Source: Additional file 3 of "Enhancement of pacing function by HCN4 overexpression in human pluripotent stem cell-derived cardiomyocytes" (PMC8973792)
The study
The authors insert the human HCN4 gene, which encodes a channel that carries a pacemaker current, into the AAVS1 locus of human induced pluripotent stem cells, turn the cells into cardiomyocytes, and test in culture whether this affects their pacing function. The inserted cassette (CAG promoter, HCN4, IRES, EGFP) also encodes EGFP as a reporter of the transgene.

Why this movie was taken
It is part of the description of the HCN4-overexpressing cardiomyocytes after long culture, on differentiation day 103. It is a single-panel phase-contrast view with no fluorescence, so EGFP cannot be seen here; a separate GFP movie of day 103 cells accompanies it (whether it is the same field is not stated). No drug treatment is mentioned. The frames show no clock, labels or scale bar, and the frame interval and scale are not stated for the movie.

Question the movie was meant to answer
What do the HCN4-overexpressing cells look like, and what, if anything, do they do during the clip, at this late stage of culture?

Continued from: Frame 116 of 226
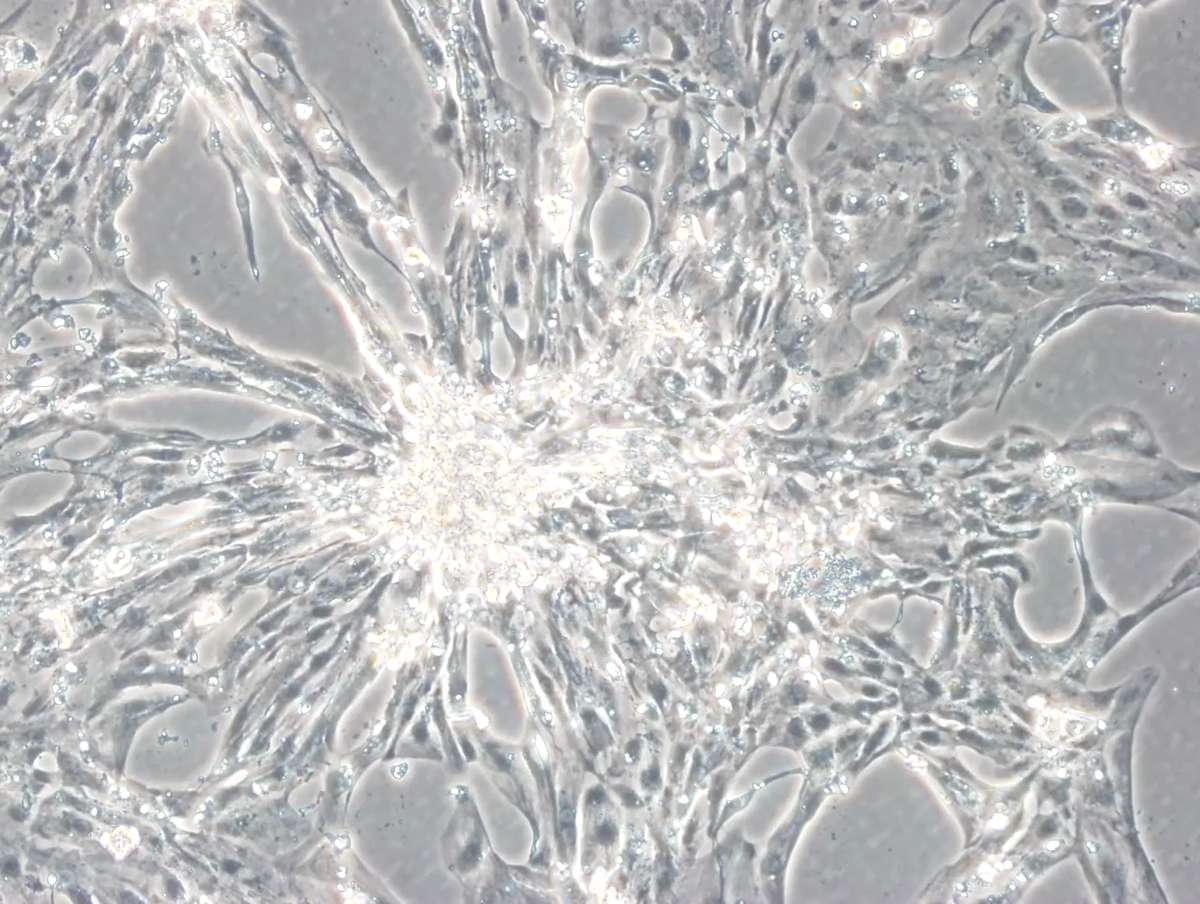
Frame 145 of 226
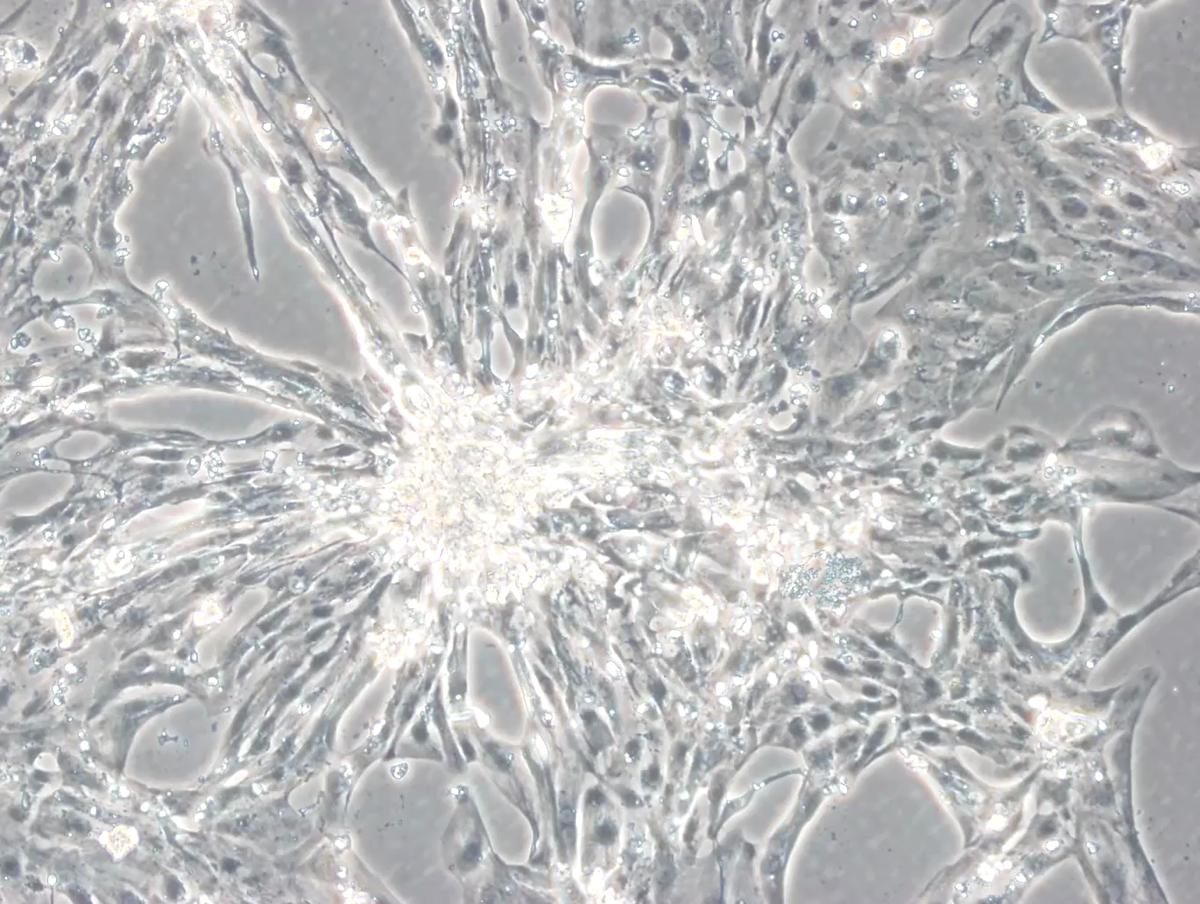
The network settles, pauses, and shows the first small movements of another beat. Relaxation is complete by about frame 123, and the strands then lie almost still until frame 141. From frame 142 part of the tissue has started to move: the mound and its right flank, the bundles extending from that flank and the strand at the upper left have covered roughly a quarter to a third of a full beat's travel. The lower-right knot and the outlying bundles at the top have barely shifted.

That difference suggests the contraction starts earlier near the mound's right side than in several outlying groups. Pacemaking there with conduction outward would explain it, as would faster or less loaded shortening in those cells; one partial view cannot decide. The quiet stretch before it is when HCN4 current, with sodium-calcium exchange, would bring pacemaking cells to threshold. The beat then begins without any visible trigger from outside.

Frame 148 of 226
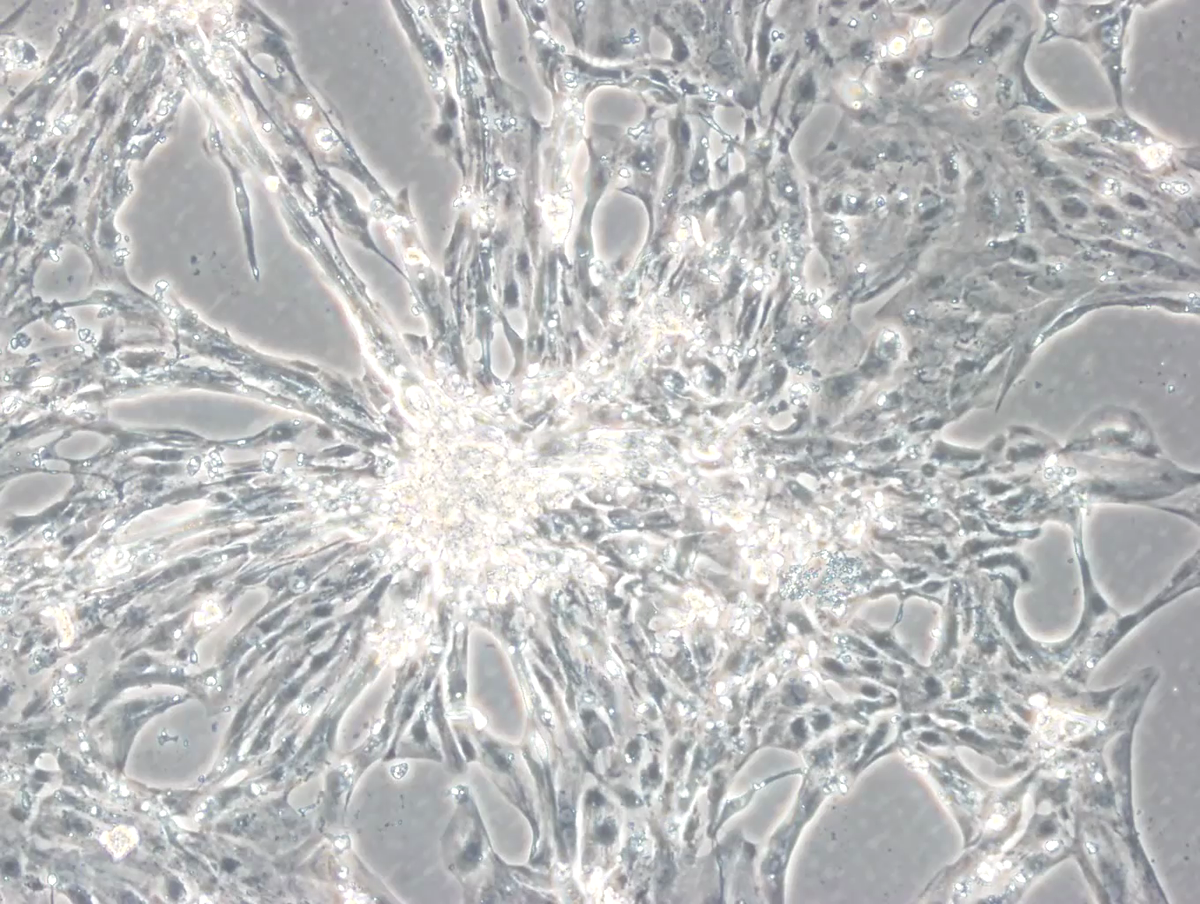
The beat goes from a partial start to full contraction within these few frames. At frame 145 only the mound's right side and some strands have moved; at frame 148 the left strands, the upper-left bundle, the lower-right knot and the tissue at the top have joined, and the right-flank bundle is pulled outward by about 0.3% of the field width. Mean displacement rises more than threefold.

The late joiners are the groups that lay nearly still a moment before, so excitation has reached the whole network, probably through gap junctions, and calcium release has followed in each group. This contraction comes about 51 frames after the previous one, which again points to a regular pacemaker. Once threshold is crossed, sodium and L-type calcium channels carry the upstroke; the contribution of HCN4, if any, came earlier, in the pause.

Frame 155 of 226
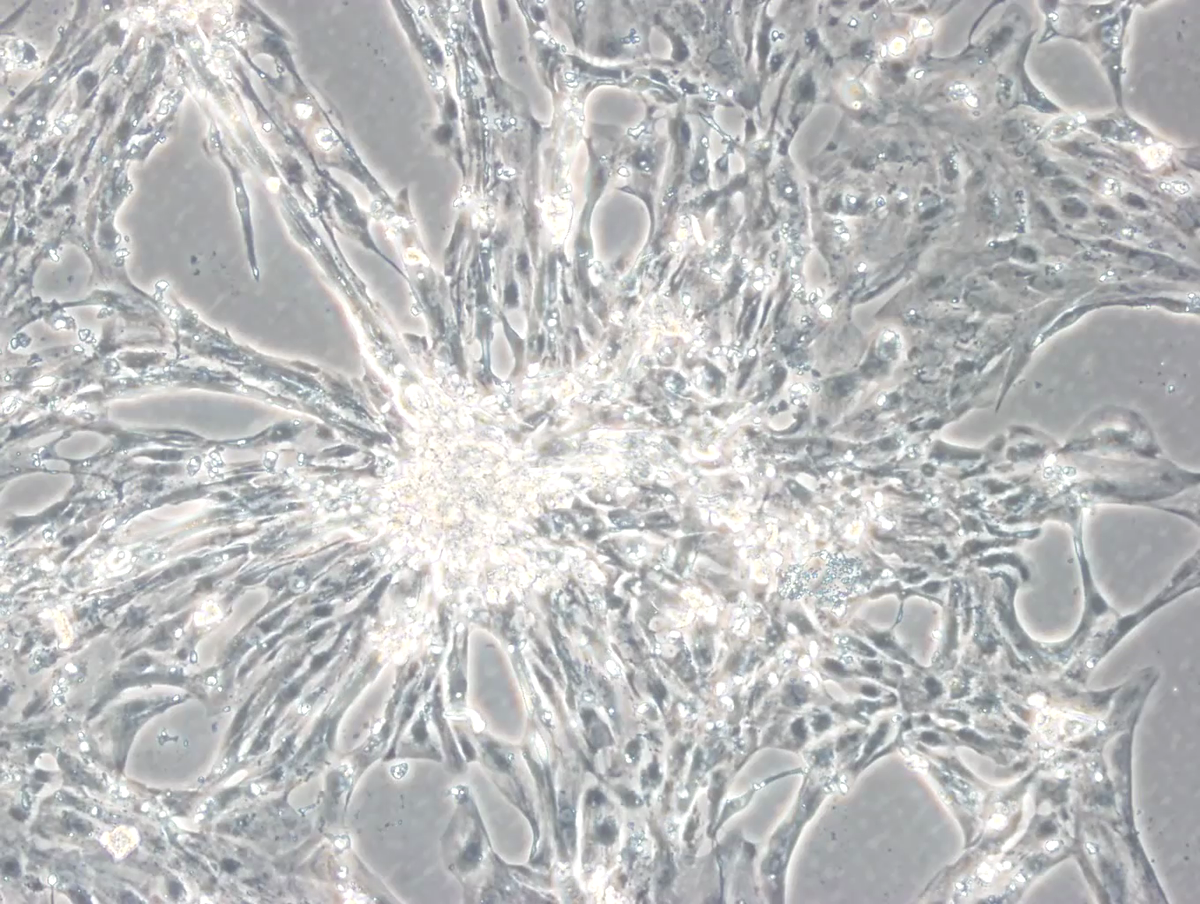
The network holds the contraction until frame 154, then starts to relax unevenly at frame 155. The right-flank bundle gives back about a third of its pull and the far-left patch swings back past rest, while the left strands gain a little more.

This is the third time the clip shows the same hand-over from early to late groups. Such constancy suggests that one dominant site, or one stable set of coupled sites, drives each beat along the same route; competing independent pacemakers would be expected to alter the order. The strands pass tension in both directions, so part of the delay may be mechanical: the left strands can be stretched or drawn further as other groups let go. The radial architecture therefore both carries the beat and shapes how each cell's shortening appears.

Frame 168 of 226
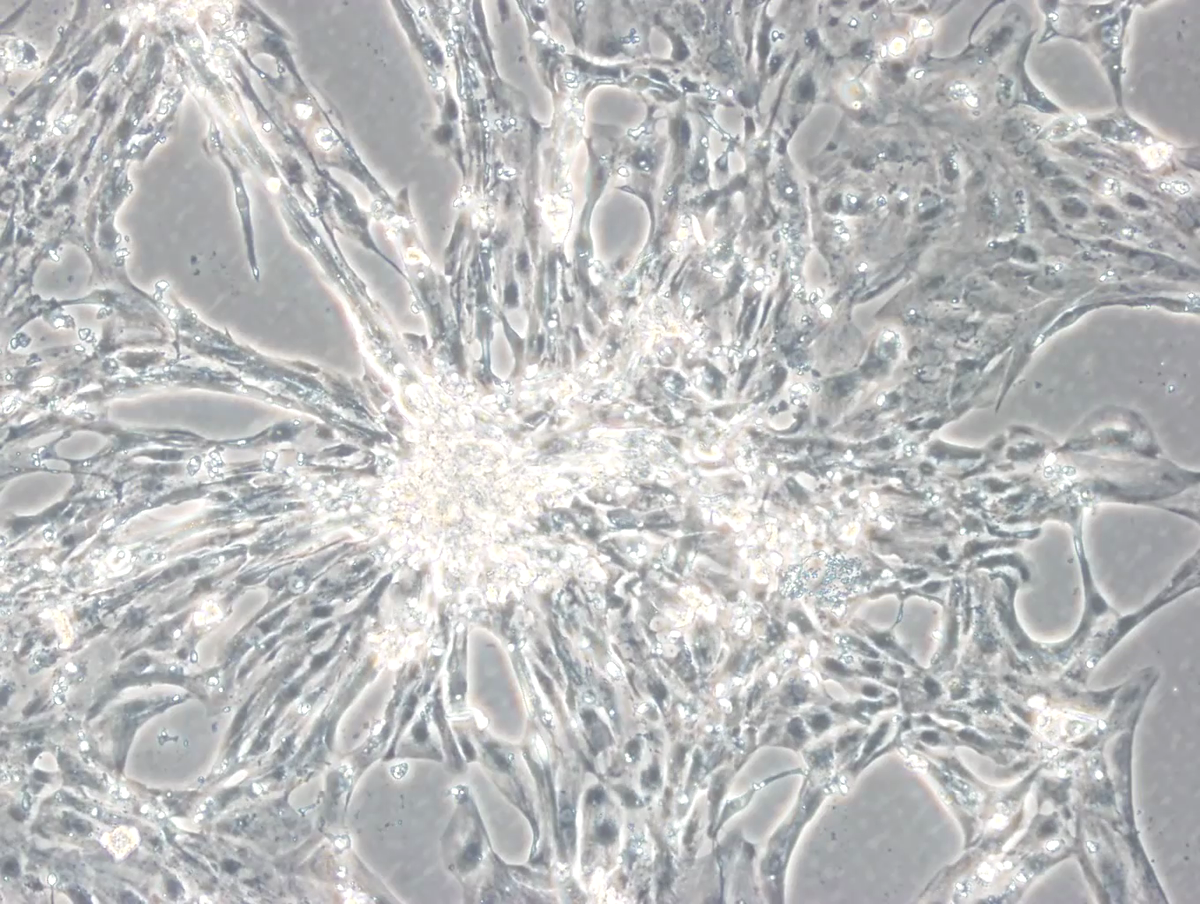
The myocytes relax across the network. The left strands are still drawn in at frame 161 and have nearly returned at frame 168, when mean displacement has fallen to about half its peak. The mound and the right-flank bundle again pass slightly beyond rest while their neighbours finish releasing.

Relaxation keeps its slow-then-quicker course. One likely reason is that the groups release in turn: while late groups are still short they hold the strands displaced, and when they let go the network recoils together. Calcium reuptake sets the pace within each cell, and elastic recoil of the matrix and stretched neighbours completes the return. As the cells repolarise, HCN4 channels should open and start the next diastolic depolarisation. That electrical step is invisible here and can only be inferred from whether another beat follows.

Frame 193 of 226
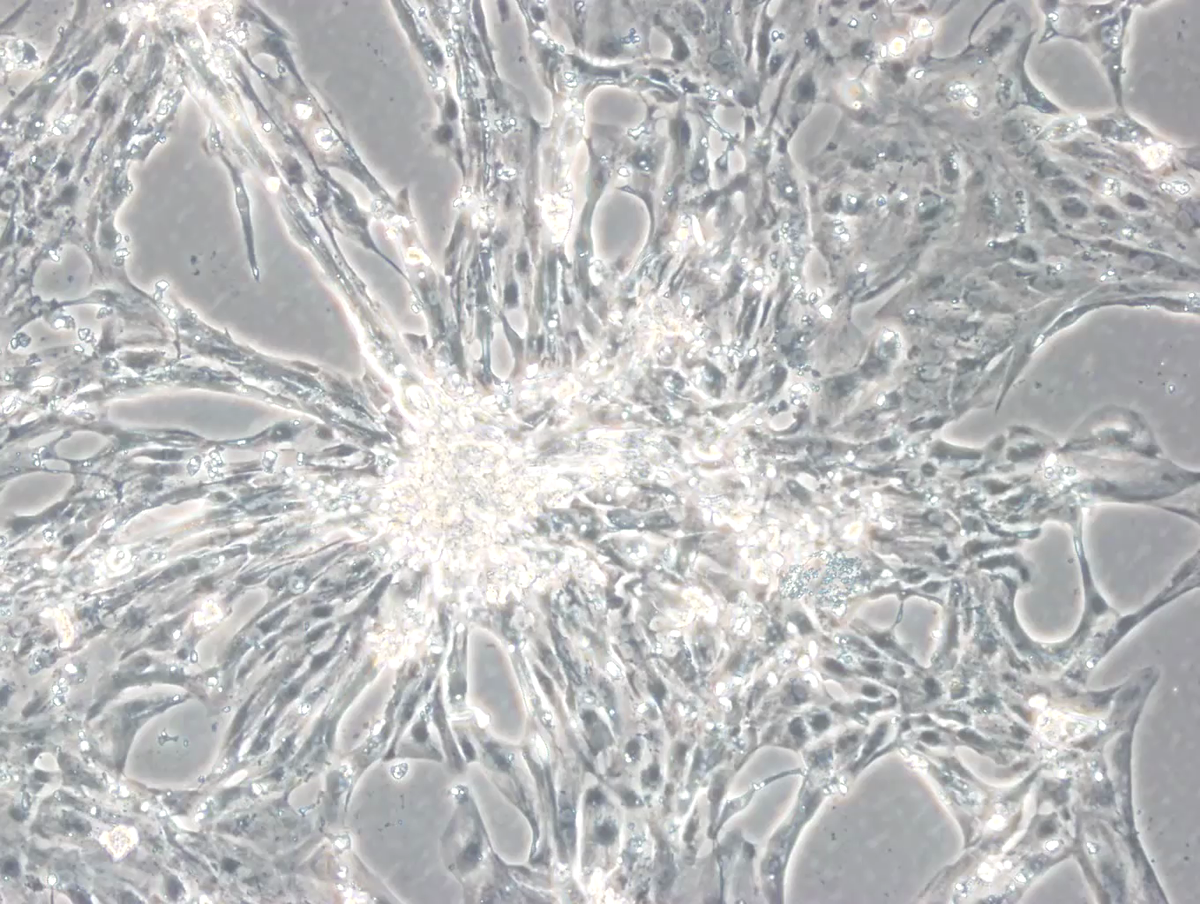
The network finishes relaxing by about frame 174, rests through frame 192, and begins another beat at frame 193. In that first partial view the mound's right flank, the bundles extending from it and the upper-left strand have covered about a third to a half of their travel, while the knot at the lower right and the outlying tissue at the top have hardly moved.

The same groups were ahead at the start of the previous beat, which strengthens the view that activation or shortening begins earlier around the mound's right side. Neighbouring patches differ, though, and there is no smooth delay with distance from the mound, so a pacemaker site cannot be mapped from this. The pause itself is the interval in which HCN4 current would act. A channel that adds inward current after each repolarisation should shorten that pause or steady it, but only a comparison with unedited cells or a channel block could show that it does so here.

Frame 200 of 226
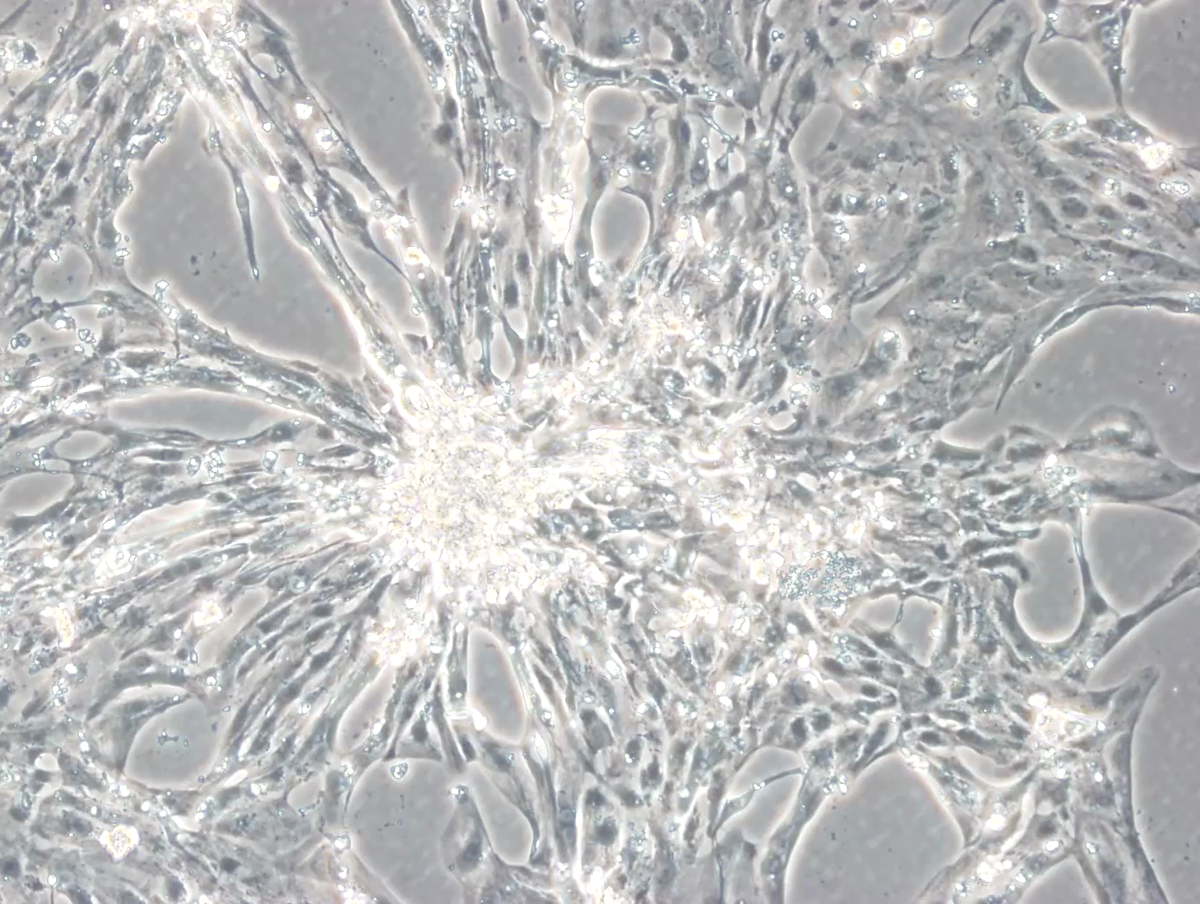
The beat completes: what began on the mound's right side and some strands at frame 193 involves the whole network at frame 200. The left strands and the upper-left bundle are now drawn toward the mound, the lower-right knot is pulled inward, and the right-flank bundle is displaced outward along its length. The flat sheet at the upper right again moves far less than the rest.

Earlier full contractions appeared at frames 46, 97 and 148, so this one, 52 frames after the last, keeps a nearly constant rhythm; a one-frame difference is below what the stepwise renewal of the picture can resolve. The amplitude is also unchanged, with no sign of fatigue or dropped beats. A coupled network led by a stable pacemaker would give this regularity. HCN4 overexpression in mice reduced heart-rate variability without raising the rate (PMC5830425), but these few beats without a control cannot test such an effect.

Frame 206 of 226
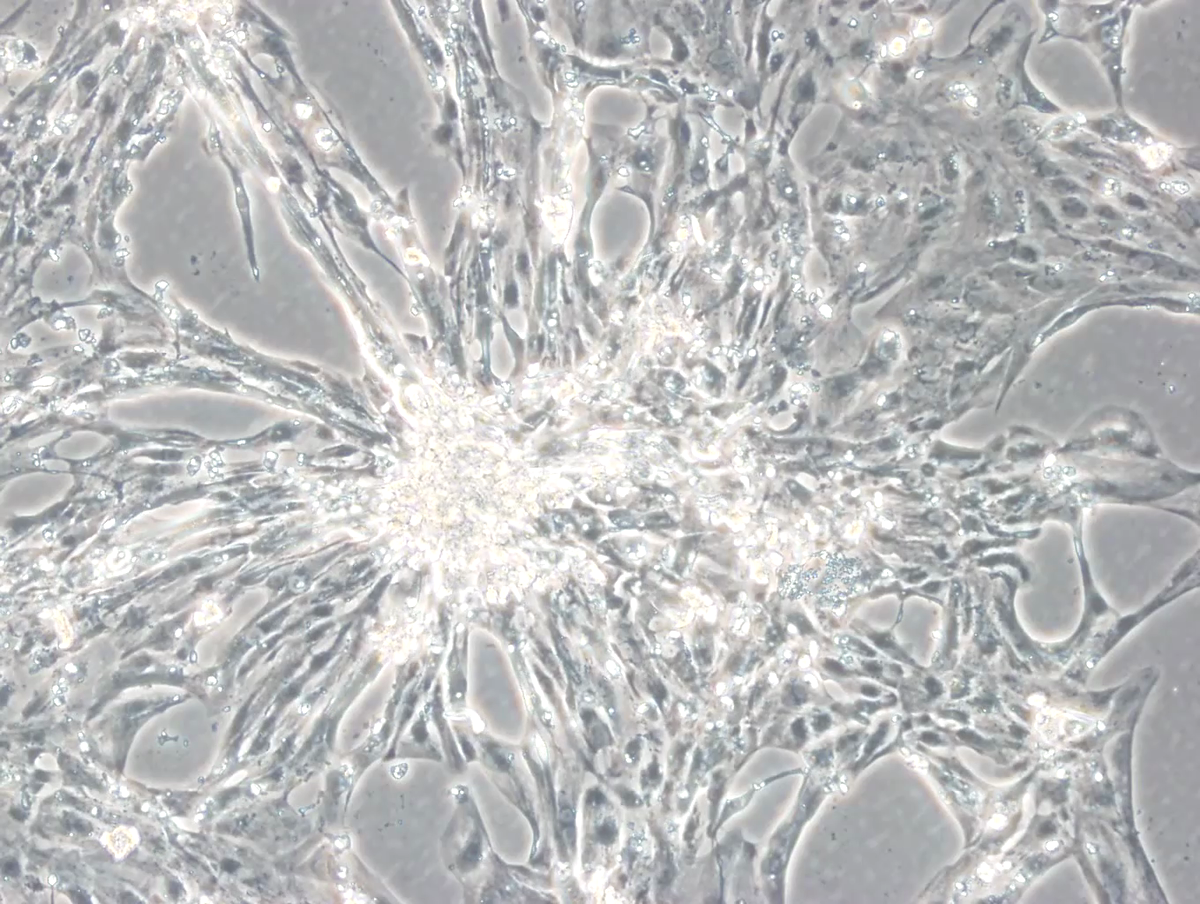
The network holds its contraction through frame 205 and begins to relax at frame 206. The right-flank bundle eases back by roughly two-fifths, the mound returns part of its shift and the far-left patch swings past rest. The left strands and the lower-right knot are meanwhile pulled a little further.

The early groups are relaxing as calcium is cleared while the late groups are still short, as in each beat so far. The mound's movement therefore reflects a balance of pulls from several sides: it is dragged as well as contracting, and its own cells cannot be said to lead merely because they shift. The strands clearly transmit force between groups, which argues against the view of isolated cells twitching in a still network. None of this distinguishes pacing by HCN4 from pacing by other inward currents.

